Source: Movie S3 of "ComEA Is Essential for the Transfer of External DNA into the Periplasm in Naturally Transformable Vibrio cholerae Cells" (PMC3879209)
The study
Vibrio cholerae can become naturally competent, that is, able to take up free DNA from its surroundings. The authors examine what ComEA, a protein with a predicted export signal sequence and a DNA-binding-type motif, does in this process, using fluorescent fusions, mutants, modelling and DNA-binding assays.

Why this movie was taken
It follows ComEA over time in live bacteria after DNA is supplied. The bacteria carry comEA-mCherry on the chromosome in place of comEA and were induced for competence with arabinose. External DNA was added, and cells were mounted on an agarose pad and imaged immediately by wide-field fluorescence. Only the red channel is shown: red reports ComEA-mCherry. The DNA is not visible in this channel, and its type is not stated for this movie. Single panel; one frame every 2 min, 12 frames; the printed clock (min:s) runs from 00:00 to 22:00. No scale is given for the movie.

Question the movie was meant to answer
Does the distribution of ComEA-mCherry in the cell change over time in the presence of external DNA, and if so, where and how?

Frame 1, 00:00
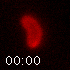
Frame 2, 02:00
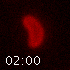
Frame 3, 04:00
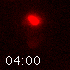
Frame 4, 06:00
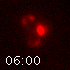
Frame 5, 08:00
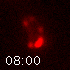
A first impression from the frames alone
Nearly the whole ComEA pool is drawn into one site within two minutes, as if by a winner-take-all switch. Seen: ComEA-mCherry is spread almost evenly at 02:00. At 04:00 there is one saturated focus, and the rest of the cell is almost dark apart from a trace toward the far pole. There is one dominant sink, not several comparable spots, and the free pool is nearly emptied. Known: a protein that diffuses freely in the periplasm can cross a bacterium in seconds, so capture needs no motor. Inference: binding capacity at the site roughly matches or exceeds the available ComEA, or binding is cooperative or condensate-like, so the first nucleus takes the pool. If so, sequestering free ComEA could temporarily limit capture of a second DNA elsewhere, a possible built-in one-DNA-at-a-time effect. Aggregation not caused by DNA is not excluded.

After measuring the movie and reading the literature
Incoming DNA soaks up most free ComEA
When a cholera bacterium is given DNA, most of its freely moving DNA-binding protein ComEA can gather at one site within seconds to two minutes; this is real in all four events filmed, but the paper already shows it, and a winner-take-all switch is not demonstrated.

What cannot be tested comes first. The DNA is invisible in these movies, its length is unknown, and no movie varies ComEA dose, lacks DNA or uses a binding mutant. Cooperativity in the cell and any limit on a second DNA are therefore untested.

What is seen is solid. ComEA, a DNA-binding protein loose in the space between the two membranes, leaves most of the cell and gathers at one site. In Movie S3 no pixel is clipped at 02:00 and one patch is at 04:00; 15-22% of the signal remains elsewhere. The same loss occurs in 4 of 4 events in 3 of 3 focal cells, and each begins as one connected cluster. These are chosen examples. In Movie S2 the far half falls from 93.7 to 19.0, the level of the optical glow, between 00:03 and 00:09, while the one neighbour keeps its even signal with slow fading.

The focus cannot be weighed. It is clipped; S3's total falls more than clipping explains, and S4's second event shows no fall at all.

The likely cause is capture by incoming DNA. Published stills show no foci without DNA, none with K63E or K62/63A, and overlap with labelled DNA. DNA foci also form with untagged ComEA. ComEA mixes across the cell in seconds, so diffusion is enough.

A winner-take-all switch is not shown. In the one cell with two events, the second starts with more ComEA and leaves about 37% of the mean signal free, against about 11% in the first. A sink of limited size would do this. My first version called the amounts taken equal; with other masks and glow correction that match is only rough, so I drop it. I also drop the use of lobed foci as evidence of several sinks. Atomic force microscopy found no cooperative binding, but at no more than ten proteins per DNA, so cooperativity at cellular levels stays open. A 2026 study says Gram-negative ComEA lacks the oligomerisation domain.

The observation is in the source paper: Figure 6 shows this cell, and the text describes one large focus that splits into spreading subclusters. The gonococcus paper reports focus growth with decay elsewhere, dose-dependent DNA capacity, and a later second focus, which argues against strict exclusion. What is left as new is a percentage and a one-cell hint. Unclipped imaging with DNA of known length would settle it.

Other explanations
1. Cooperative or condensate-like winner-take-all capture (0.2). For: one connected cluster first in 4 of 4 events; S2's remainder equals glow by 00:09. Against: 36-38% of mean signal remains in 1 of 2 S4 events; AFM found no cooperativity, but only at up to 10 proteins per DNA, so the cell's protein-rich condition is untested. S4's lobes were counted against it in my first draft; that argument is withdrawn because lobes may be one DNA.
2. Aggregation without DNA (0.03). For: N43I/N45A aggregates without DNA. Against: wild type is uniform without DNA; K63E makes no foci with DNA; the S3 focus disperses by about 14:00.
3. Display or focus artefact for the pool loss (0.02); clipping does enlarge the focus. Against: 1 S2 neighbour stays bright, glow correction, and the Fig 6B heat map.
4. One DNA at a time: untested. One cell (S4) has a second event 16-18 min after the pool had mostly refilled, which is compatible but shows nothing. Cells with many foci and gonococci with several stable foci speak against strict exclusion, though spots may come from one DNA.

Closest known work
Nearest: PMC3879209 (source, opened): the same cells and the same event, read as ComEA binding DNA at its entry point. 
PMC3999279 (opened): gonococcal ComE-mCherry forms a focus 'whereas the fluorescence in the reminder of the cell decayed'; a second focus at 18 min; ComE dose sets DNA capacity. Same: pool loss and capacity idea. Differs: species, about 10 min growth, stable foci. 
PMC13168374 (opened): Geobacillus ComEA oligomers condense DNA; says Gram-negative ComEA diffuses freely and lacks that domain. 
PMC9747964 and PMC8262900 (abstracts only): oligomerisation domain absent in Gram-negatives; Vibrio/Neisseria ComEA relocalises dramatically. 
PMC4147865 (mBio 2014, could not be opened). 
Left as new: only the loss percentages and the unequal fractional loss in one cell's two events.

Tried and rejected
Clipped Gaussian plus halo fit to weigh the focus: poorly constrained, not used as proof. Simulation: useful for the far pool only; it misses total signal and clipped area. 'Each event absorbs a set amount' (first draft: 63 and 61 units): re-tested with glow correction and four masks; the near-identity is specific to one setting, so the claim is narrowed to unequal fractional loss. S4 lobes as several sinks: rejected, since the first cluster is connected at every threshold used. S2's remaining free pool cannot be measured below the glow.

